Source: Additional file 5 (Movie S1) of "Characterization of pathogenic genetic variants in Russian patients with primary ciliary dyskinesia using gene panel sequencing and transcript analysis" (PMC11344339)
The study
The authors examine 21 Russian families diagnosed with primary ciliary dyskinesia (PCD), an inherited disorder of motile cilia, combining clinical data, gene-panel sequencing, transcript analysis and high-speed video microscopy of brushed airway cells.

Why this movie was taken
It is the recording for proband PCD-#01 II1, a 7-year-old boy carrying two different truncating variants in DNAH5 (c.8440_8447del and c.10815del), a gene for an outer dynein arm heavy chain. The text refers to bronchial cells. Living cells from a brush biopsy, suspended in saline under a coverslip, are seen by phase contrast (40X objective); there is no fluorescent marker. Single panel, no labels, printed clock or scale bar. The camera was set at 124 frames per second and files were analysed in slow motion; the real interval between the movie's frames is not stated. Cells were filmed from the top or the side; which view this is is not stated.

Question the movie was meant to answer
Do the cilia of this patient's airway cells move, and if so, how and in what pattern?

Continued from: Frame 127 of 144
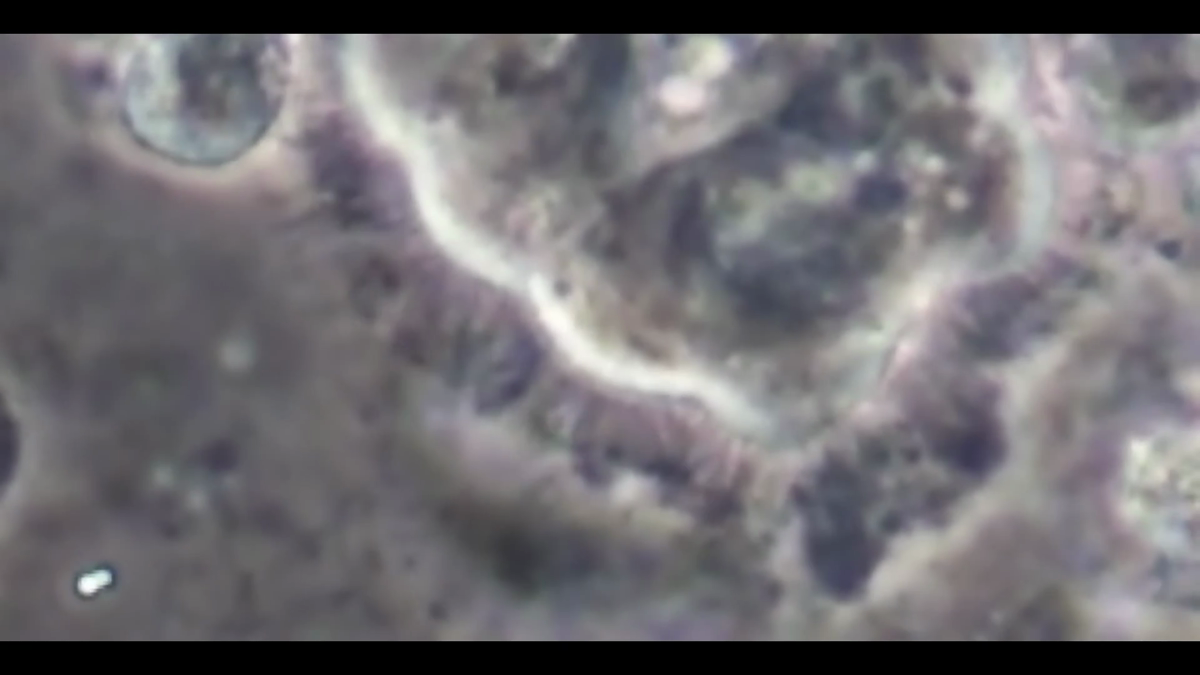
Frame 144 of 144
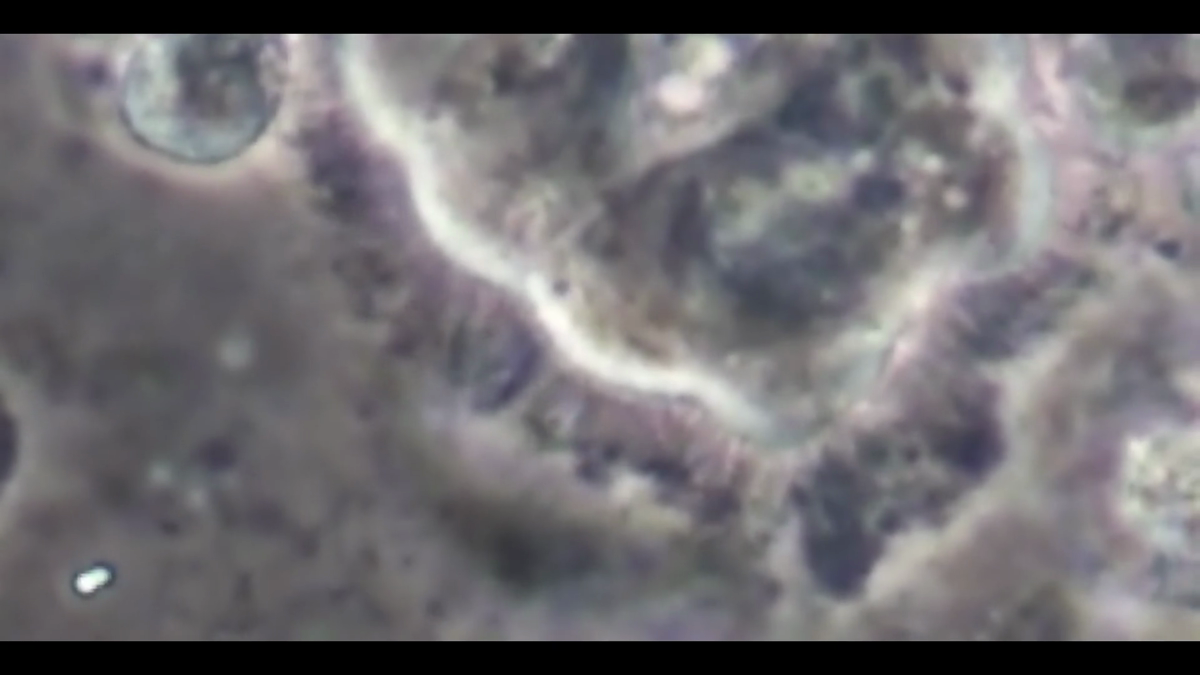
The cilia end the record without an effective stroke, but not wholly still. On the flank near the rounded cell, the outer strand of the restless tuft makes another sweep toward the clump at the cluster's tip, while the bases keep their angle and the large dark clump its place. The record is about 1.15 s if every camera frame was kept, more than eleven beats at 10 per second. For the question asked, these cells show no coordinated beat, only weak, local, low-amplitude flicker in an otherwise still fringe. The picture fits DNAH5 loss, with cilia built but lacking outer-arm force, though partial ATP loss or brushing damage is not excluded.

Other material at the outer fringe also changes. The rounded dark body with a paler centre holds its ring shape through most of the interval, then opens and blurs into a slanted smudge near the end, while the outward-pointing streak near the rounded cell fades. Neither swings rhythmically. Mucus or debris tilting or leaving focus is likely; a displaced tuft of ciliary tips is possible. The drifting smudge comes to rest beside the rounded cell early in the interval, so the local flow has weakened or the smudge has caught there.

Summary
Airway cilia bend when dynein arms use ATP to slide microtubule doublets. Outer arms supply much of the power, and coordinated strokes move mucus. DNAH5 encodes an outer-arm heavy chain, so two truncating variants, if on opposite alleles, should leave built but weakly powered cilia.

The movie fits that. A fringe of cilia borders the cluster throughout, about 1.15 s if every camera frame was kept, and makes no effective stroke or travelling wave. The ciliary bases and the large dark clump at the cluster's tip stay still. Along the flank near the rounded cell, however, the outer part of the fringe moves weakly and keeps doing so to the end. The cluster and nearby objects also shift slowly together, probably by stage or sample drift.

A loose rounded cell travels from the start, covers about the width of its rounded neighbour by frame 31 (about 0.24 s), passes it and is almost gone by frame 55 (about 0.44 s). A dark smudge that had been still drifts the same way from about frame 103 to frame 133 (about 0.82–1.06 s). Passive flow is the likeliest cause of both.

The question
Largely answered. Most cilia show no visible beat and none shows an effective or coordinated stroke, but the fringe is not completely immotile. On one flank, a faint strand at the edge of a dark tuft sweeps back and forth along the fringe, with forward sweeps beginning near frames 52, 78, 104 and 131. That is loosely rhythmic, about every 26 frames, or roughly five per second if every camera frame was kept. The ciliary bases do not move with it. The best reading is largely immotile cilia with weak, local, low-amplitude flicker. In another study, DNAH5 patients likewise had mostly immotile and some partly immotile cilia, with frequencies from 0 to 5.8 per second in the proband (PMC13598022); others had immotile cilia (PMC12310455). The true frame interval is unstated, and the film cannot exclude partial damage or ATP loss, or prove DNAH5 loss as the cause.

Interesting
1. The tuft flickers while its base and the nearby cell edge hold, and it continues after the loose cell has gone. Residual inner-arm bending is likeliest; mucus or passive bending remains possible. In this study's movie of proband PCD-#06, whole tufts swing rhythmically, whereas cilia of proband PCD-#011 move no more than the cell interior; this boy's fringe lies between. Confidence that movement is present is high, that it is active ciliary bending moderate. Longer uncompressed recording, before and after ATP depletion, would test it.

2. Movement is uneven along what are probably several cells: one flank flickers while the clump and far flank are nearly still. Cells may differ in remaining inner-arm activity, or in damage, focus or trapped mucus. Confidence in the unevenness is moderate to high, in its cause low. Viability dyes, ATP-reactivated permeabilised cilia, DNAH5 staining and regrown cultures would separate these.

3. Dark material stays among the cilia and at their tips, changing shape without being carried along the border. It may be mucus that the cilia fail to clear, bunched cilia or brushing debris. Confidence is low. Mucin and acetylated-tubulin staining, gentle washing and tracer beads, compared with control cells, could tell.

